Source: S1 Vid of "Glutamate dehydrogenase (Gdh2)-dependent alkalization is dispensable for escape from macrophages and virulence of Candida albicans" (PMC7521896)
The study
The authors ask what the enzyme Gdh2, which releases ammonia from glutamate, does in the fungus C. albicans. They test its role in raising the pH of growth media, in hyphal growth, in encounters with macrophages and in infection of flies and mice.

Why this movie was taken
It follows the Gdh2 reporter in living fungal cells placed with macrophages. C. albicans strain CFG273, carrying Gdh2 tagged with GFP (green, reports Gdh2 level), was grown overnight in rich glucose medium (YPD), washed, and added 1:1 to RAW264.7 mouse macrophages in CO2-independent medium with serum. The macrophages were pre-stained with LysoTracker Red (red, marks acidic compartments inside the macrophage). Single panel: DIC, green and red channels overlaid, one frame every 1.5 min for about 3 h; the printed clock is h:min:s. Scale bar present, length not stated.

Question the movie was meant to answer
Does the Gdh2-GFP signal of the fungal cells change during co-culture with macrophages, and if so, when and in which cells?

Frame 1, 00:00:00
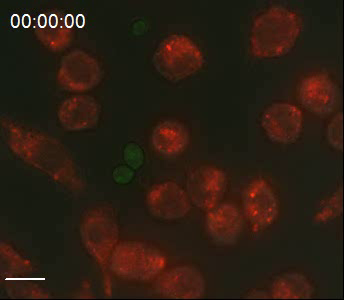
Two organisms are about to meet: *C. albicans* yeast and RAW264.7 macrophages. A macrophage normally binds a yeast, wraps membrane around it and fuses the resulting phagosome with lysosomes, exposing the fungus to acid and hydrolases in a compartment thought to be poor in glucose. The fungus can respond by switching to amino acids as carbon source and by growing as hyphae. Gdh2 serves that switch: it oxidatively deaminates glutamate to α-ketoglutarate, feeding the TCA cycle and releasing ammonia. In yeasts such catabolic enzymes are typically held down by glucose, so cells from YPD should start with little Gdh2, and the GFP fusion can report whether its level changes on contact or uptake.

At present the encounter has not begun. Three fungal cells, a touching pair (probably mother and daughter) and a single one, are rounded yeasts without hyphae, lying free between the macrophages. Their Gdh2-GFP signal is weak and fairly even, consistent with low basal enzyme, though autofluorescence may contribute. The macrophages are mostly round, a few elongated; LysoTracker marks many acidic puncta, often clustered on one side of a darker area that is probably the nucleus. No acidic compartment surrounds a yeast yet, so this is the pre-uptake baseline.

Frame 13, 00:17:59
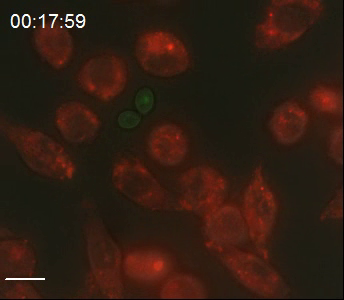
The macrophages are settling into active crawling, but they have not captured the yeast pair. Several that began rounded are now polarised or spindle-shaped, and one below the central cluster stretched a process toward it and then joined it, which implies actin-driven protrusion and adhesion. One cell beside the pair lengthened toward it near 15 min, then rounded up again without engulfing it.

The two yeasts, still joined, shifted about, with their largest jump in the last 3 min. *C. albicans* yeasts do not swim, so medium flow or unseen thin macrophage protrusions probably moved them. The single yeast came close to the upper macrophage, faded and is no longer visible; drift or loss of focus explains this as well as uptake does.

Gdh2-GFP in the pair remains low, with no sustained rise, and neither yeast has formed a hypha, so about 18 min in this medium has not visibly raised the enzyme. LysoTracker puncta are dimmer in many macrophages, but bleaching or focus could cause that without any loss of acidity.

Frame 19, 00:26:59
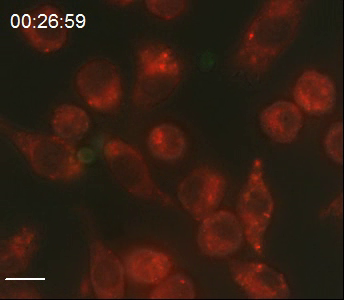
The macrophages are now making contact with the yeast pair, and uptake may be starting but is not shown. The still-joined yeasts travelled from the upper macrophages to the gap between two elongated ones. The lower macrophage drew its tail away from the central cluster and extended its LysoTracker-rich end toward them, as expected of an actin-driven crawling cell that is probably sensing or already touching the fungus. One yeast now abuts the left macrophage's acidic, puncta-rich edge; its partner is blurred beside it. Thin membrane may be pulling them, though flow remains possible. No LysoTracker ring encloses either yeast, so a mature acidic phagosome is not evident.

Gdh2-GFP has not risen. The pair's dimming coincides with defocus, so it does not show enzyme loss. A faint yeast beyond the upper macrophage may be the missing single one, which would favour drift over lasting uptake. LysoTracker has brightened again in several macrophages, making focus a likelier cause of the earlier dimming than bleaching.

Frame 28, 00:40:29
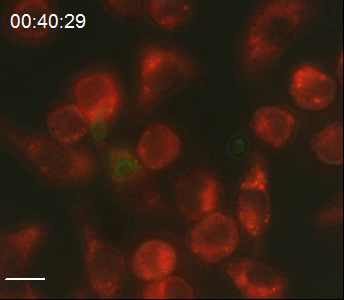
The elongated macrophage has now captured one yeast of the pair. Between about 30 and 31.5 min, that yeast jumped from the left macrophage's edge into this cell's leading end, so the likelier captor is not the neighbour it first abutted. LysoTracker-rich cytoplasm then curved around it and the two moved together, which fits engulfment, with lysosomes gathering at a new phagosome. A closed acidic ring is still not clear. The partner stayed outside, and the pair has come apart. The upper macrophage brought its acidic side against this partner and may be starting uptake. A faint extension from the partner could be a bud, a germ tube or macrophage membrane.

Gdh2-GFP has not clearly risen in the captured yeast: it stands out from its surroundings no more than at capture, while a haze in the GFP channel gathers around it inside the host. Ten minutes inside is probably too short to see much new fusion protein. The free single yeast, now sharply focused, is still dim and unbudded. Its return favours drift over earlier uptake, and it suggests that the medium alone has not raised Gdh2.

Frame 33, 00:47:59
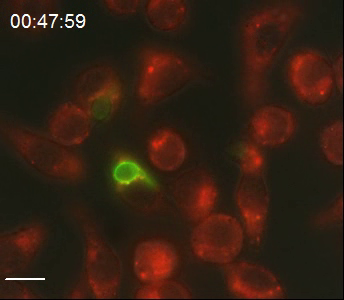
The signal around the captured yeast jumps just after engulfment, but at a speed and in a place that Gdh2 synthesis alone hardly explains. It climbs from about 43 min and is four to five times higher over background by 48 min. New transcription, translation and GFP maturation are usually slower, though induction may have begun at uptake. The light is strongest as a tight rim at the yeast's edge, brighter than its interior, with a tail reaching into the macrophage. C. albicans Gdh2 is reported to be cytoplasmic [PMC8781990], so the enzyme's own location does not predict a rim, and the tail appeared too fast for a typical germ tube. Fluorescence in or around the phagosome, from host or fungus, is plausible. Uninfected neighbours stained with the same dye and lit in the same way gain no such signal, so general conversion of LysoTracker by light is unlikely.

The former partner moved into the edge of the upper macrophage by 43 min, so uptake is likely there too. Its own signal stays low, while a mixed haze gathers beside it in the macrophage. The spindle-shaped macrophage meanwhile extended its acidic tip to the free yeast, which stayed dim until contact and then blurred; capture is possible but not shown.

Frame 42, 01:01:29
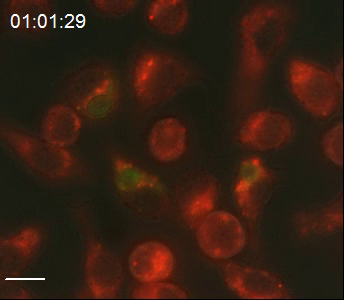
All three yeasts now appear to be inside macrophages, and acidic compartments are gathering around them. The spindle-shaped macrophage took up the free yeast: the yeast was at its tip by 51 min, then moved inward as the cell shortened. LysoTracker-rich compartments crowded around it from about 57 min, as expected if lysosomes are being delivered to a new phagosome. The former partner now lies within the upper macrophage's outline, beside an acidic band.

The first yeast's flare stayed high to 49:29, then lost about 70% of its light by 50:59, too fast for ordinary turnover of a GFP fusion. The light dropped in the rim, the interior and the surrounding haze together while other cells kept their focus, so defocus alone is a poor explanation; quenching or loss of a fluorescent content from the phagosome is possible. A second, smaller flare came at 57 to 60 min and also faded. This weakens Gdh2 induction as the cause. Its tail broke into LysoTracker puncta and then looked smooth again during the second flare, so macrophage compartments along an extension of the phagosome are likely, with a short germ tube not excluded.

The first yeast's interior is little brighter than the brighter free yeast of the original pair was, so induction is not yet secure. No certain hypha is evident.

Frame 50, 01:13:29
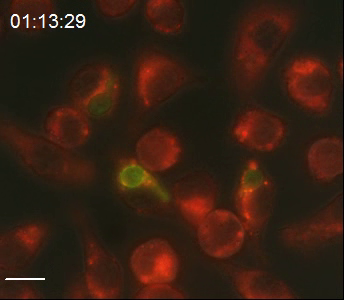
The first captured yeast is probably forming a germ tube inside its macrophage, and its Gdh2-GFP may be rising. The signal climbs unevenly over about 12 min, with dips, and much of the gain comes in the last 3 min. A slow part could be new synthesis, but the last step is too quick for that alone. With Gdh2 reported to be cytoplasmic, light now filling the body fits the enzyme better than the earlier flare did, while the rim may still include host fluorescence around the phagosome.

The tail now looks smooth, straight and continuous with the yeast, about a third as wide, as a germ tube would be. LysoTracker puncta that lay along it earlier may have decorated the phagosome around a tube that was already present. It is only slightly longer than at one hour, so growth is slow. Serum, warmth and uptake can all favour this switch.

The upper yeast stays dim, with a faint strand running from it along the acidic band to its host's far side, which may also be a germ tube. The last captured yeast remains round and dim, with acidic compartments pressed around it; its later uptake could explain a lag.

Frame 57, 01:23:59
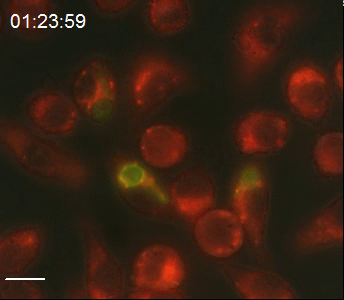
The last captured yeast's phagosome is probably maturing. Discrete acidic compartments pressed around this yeast until about 01:16:29. The one at the macrophage tip is gone by 01:18, and by 01:21 a diffuse halo carrying both signals surrounds the fungus. Lysosomes fusing with the phagosome and spreading their contents could do this, though the yeast also blurs, so focus may contribute. Because the halo extends beyond the yeast, it probably includes host fluorescence. The yeast's interior brightens together with this halo, so it shows no secure Gdh2 rise.

The first yeast's signal drops by 01:18 to about its level before the last step up, and recovers by 01:24, again with a bright rim. Swings this quick are not synthesis and breakdown of enzyme, so only the raised average is a candidate for induction. Its tail has barely lengthened; it now looks thinner, with LysoTracker signal along it. A tube stalled near its host's edge would fit, and elsewhere many C. albicans tips stop elongating inside macrophages [PMC11482207].

The upper yeast stays dim, but the strand continuing from it now crosses its host to the far margin as the host elongates along it, which fits a hypha growing in the phagosome.

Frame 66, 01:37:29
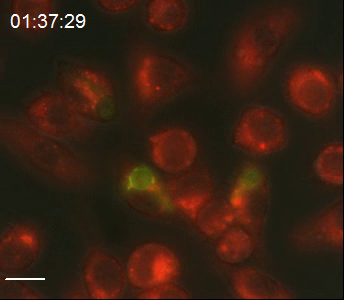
An uninfected macrophage beside the last yeast's host divides, so co-culture has not stopped macrophage proliferation here. Already rounded as in mitosis at 01:24, it elongates by 01:27 and furrows by 01:28:29, as expected of an actomyosin ring. Two smaller daughters are distinct by 01:33, both carrying acidic compartments, many initially near the cleavage plane.

The upper macrophage meanwhile is drawn out to a point between about 01:27 and 01:31, on the side opposite its yeast and in line with the strand crossing the cell. The point then moves farther out, to over three yeast lengths from the yeast's centre. A hypha growing at its tip and pushing on host membrane is the likeliest cause, although the yeast itself stays dim.

The last captured yeast's interior brightens until 01:36, which could be Gdh2 induction lagging behind the first yeast's, but it loses about a third of its contrast at 01:37:29, too quickly for enzyme loss. Bright acidic compartments also reappear beside it, so the earlier halo is weaker evidence that lysosomes had fused with the phagosome.

The first yeast's signal peaks near 01:28 and is still strong, now spread through its body, though its rim fluctuates. Its tail fades without lengthening, as a stalled tube might. Uptake alone has not produced a uniform response.

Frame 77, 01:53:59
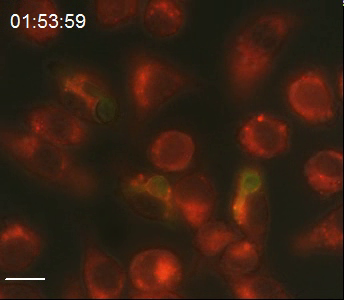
The three fungi now differ clearly in both signal and shape. The first yeast loses about a quarter of its signal between 01:37:29 and 01:40:29, then fades steadily, to about half its contrast by 01:54. Its tail and rim fade with it. The slower part could include falling Gdh2 or dilution into growing tubes. The first step is faster than a stable fusion protein would normally be degraded, and light is lost around the yeast as well as in it, so a focal shift alone is a poor explanation. GFP quenching by an acidified yeast cytosol, or loss of phagosome or host fluorescence, is possible. The yeast also shifts less than its own diameter across its host, probably carried in its phagosome, while LysoTracker compartments regroup around it.

The last captured yeast's signal swings, bright at 01:43 to 01:45 and dimmer at 01:46 to 01:50, without a net rise above its level near 01:35. The band running from it along its host lengthens by about a third, at a pace expected of a germ tube, with acidic compartments beside it.

The upper yeast dims further while a dark-edged tube leaving its body comes into view, and the host's pointed end moves slowly outward. Filamentation there is therefore likely despite low Gdh2-GFP. The daughter macrophages stay adjacent, their acidic compartments clustered.

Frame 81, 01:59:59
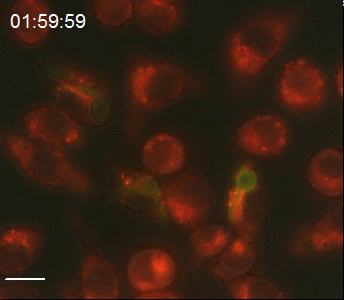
The upper yeast is growing as a hypha inside its macrophage, and the other two fungi show tubes as well. A faint tube runs from the upper body for several yeast diameters, past the LysoTracker-rich area of the host, with acidic puncta lined up beside it. Its far end was already outlined before 01:54, so most of its sharper look is a tube coming into focus, not growth within six minutes.

The first yeast's host now has a smooth, dark-edged tip emerging from its far side, first visible at about 01:57, and a second band runs from the yeast down the host's near edge. Two tubes from one yeast, or one curving tube, could give this. The yeast's Gdh2-GFP has sunk to about the level of the free yeasts at the start.

The last captured yeast's band joins its body and has puncta along both sides. This favours a germ tube in an elongated phagosome decorated by lysosomes. Its Gdh2-GFP holds steady and looks stronger mainly because the yeast is sharper. The upper yeast remains dim, so filamentation does not appear to require a strong Gdh2 rise.

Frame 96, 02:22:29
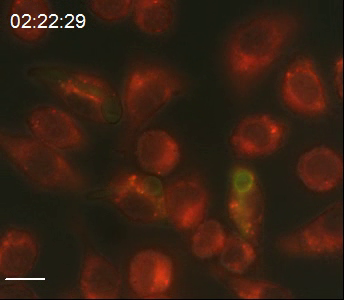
The fungi are still growing as hyphae inside living macrophages, stretching their hosts. The upper yeast's body and tube tip move apart gradually, adding about a fifth to their separation while its host becomes more spindle-shaped. Tip growth pushing on the phagosome and host membrane would do this, although focus and host movement contribute. The last captured yeast's band also reaches about a fifth farther along its host, though its end is diffuse.

The first yeast is round and distinct again yet still dim, so defocus alone does not explain its earlier signal loss. The smooth, hypha-like tip on its host's far side has moved outward too, by more than half a yeast length. All three tips advance at roughly 0.2 µm/min if a yeast is about 5 µm across, so growth does not follow Gdh2-GFP brightness. Whether this tip belongs to a straight tube or one curving through the cell cannot be traced.

The last captured yeast keeps the strongest Gdh2-GFP signal, which fluctuates without a clear further rise. Acidic puncta gather around it and persist along the upper tube, so the hosts retain acidic compartments; this does not tell us the pH inside each phagosome.

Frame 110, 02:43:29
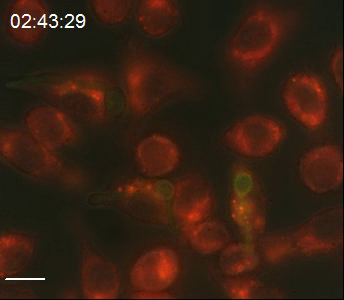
All three fungi now look filamentous and are still elongating, distorting their hosts without yet killing them. The upper yeast's tip moves another fifth or so away from its body, drawing the host into a long spike. Taking the yeast as about 5 µm across, that is roughly 0.2 µm/min, a pace expected of polarised wall synthesis at the tip. The last captured yeast's tube lengthens by a similar fraction, extends past its host's end and overlaps a daughter macrophage; whether it pierces or merely stretches membrane is unresolved.

In the first yeast's host, acidic puncta line up between yeast and opposite tip, suggesting a straight hypha rather than a curving one, and this tip has also moved outward. The faint band down the other edge could be a second tube.

The last captured yeast loses about a third of its Gdh2-GFP contrast between 02:24 and 02:25:29 and stays at the lower level. The step is too quick for enzyme breakdown and takes light from the surrounding halo as well; quenching, a shift of the yeast in its phagosome or loss of host fluorescence could cause it. It is still the brightest of the three, and the upper one is the dimmest. Elongation goes on after this drop, so again it does not track signal. The hosts keep acidic puncta, arguing against wholesale lysosomal rupture.

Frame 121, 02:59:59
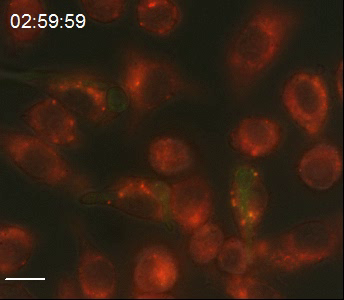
The three fungi remain filamentous inside hosts that have not visibly lysed, and hyphal growth continues. The upper yeast's tube now runs past the recorded area, so its tip has advanced or been carried farther out. The first yeast's opposite tip moves slightly outward, while its other band sharpens into a tube with a rounded end beyond the host's edge. This supports two germ tubes from one mother cell, though the yeast itself is now blurred.

The last captured yeast's body loses much of its Gdh2-GFP signal, mainly between 02:51 and 02:54, while its tube appears continuous with the body. A focal change probably explains most of this; cytoplasm moving into the hypha could add to it, but enzyme loss is not shown. The tube now passes along the daughter macrophage's edge, making penetration of that cell less likely.

Overall, the Gdh2-GFP increases followed uptake but were uneven and fluctuating, whereas hyphae formed even where signal stayed low. Acidic puncta persist beside the tubes, so the hosts still maintain acidic compartments.

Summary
*C. albicans* cells taken up by a macrophage lose easy access to glucose and can turn to amino acids, for which Gdh2 converts glutamate to α-ketoglutarate and ammonia. Three dim yeasts began outside the macrophages. Crawling macrophages captured one of the joined pair at about 31 min, its partner by about 43 min and the single yeast at about 51 min. LysoTracker-positive compartments then gathered around the fungi, although fusion with phagosomes was not shown. The first yeast's signal flared at 43 to 49 min and collapsed by 51 min, rose again unevenly to a peak near 01:28, then faded to its starting level by about 02:00. The last captured yeast rose from about 01:21, stayed bright with swings from about 01:30 to 02:24, then fell in steps at 02:25 and 02:52. The partner never rose and slowly dimmed. All three formed hyphae, the partner's host being drawn to a point by 01:31, and their tips advanced at roughly 0.1 to 0.2 µm/min, if a yeast is about 5 µm across, to the end. They stretched their hosts, but no infected macrophage visibly lysed, and a neighbouring uninfected one divided at 01:28.

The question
The movie answers partly: Gdh2-GFP probably rises after uptake, in two of three yeasts, at different times and not permanently. All were dim at 00:00, and the still-free yeast remained dim at 00:40, arguing against the medium alone as a quick trigger. The first captured yeast was bright at 01:24 but dim by 02:00. The last brightened 30 to 45 min after capture, to two or three times its contrast when free. The captured partner did not rise. In the companion movie with primary macrophages, ingested yeasts likewise look brighter than free ones. Light around the fungi confuses the reading: in the first yeast's flares it was as bright at the rim as inside, although Gdh2 is reported to be cytoplasmic [PMC8781990], so the 43 to 49 min flare is not secure evidence of synthesis. Uninfected macrophages showed no comparable change, so neither lamp changes nor general dye conversion explains it. With three yeasts, and none left outside after about 51 min, uptake cannot be separated from time in culture.

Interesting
1. Signal and growth came apart. The partner dimmed yet formed the longest hypha, and the first yeast's second tube appeared while its signal was falling. Filamentation may not need high Gdh2; in a companion movie *gdh2* mutants also form filaments among macrophages. Mother and daughter may also differ in age or phagosome. I am fairly sure of the divergence. Test with a constitutive second fluorophore and z-stacks in wild type and mutant.

2. The light changed in sudden steps: about 70% was lost within 90 s near 50 min, and smaller steps followed at 01:37 and 02:25. Synthesis and breakdown are too slow, and focus alone is unlikely because light was lost around the yeasts too while other cells stayed equally sharp. Acidification of the fungal cytosol could quench GFP, or the phagosome could lose fluorescent contents. The steps are well supported, their cause a guess. Test with a cytosolic pH sensor, a pH-resistant tag and unlabelled fungi in LysoTracker-stained hosts.

3. Acidic puncta stayed lined along the tubes to 02:59 while the hosts stretched. Elsewhere, stretch of a phagosome by hyphae recruits and inserts lysosomes through calcium release, which preserves the membrane [PMC7713255]. That would fit here, but the puncta may simply be squeezed beside the tubes, and they do not show that the phagosomes are acidic. The alignment is fairly certain, its function a guess. Test with LAMP1 and galectin-3 reporters and a phagosomal pH probe, buffering calcium.

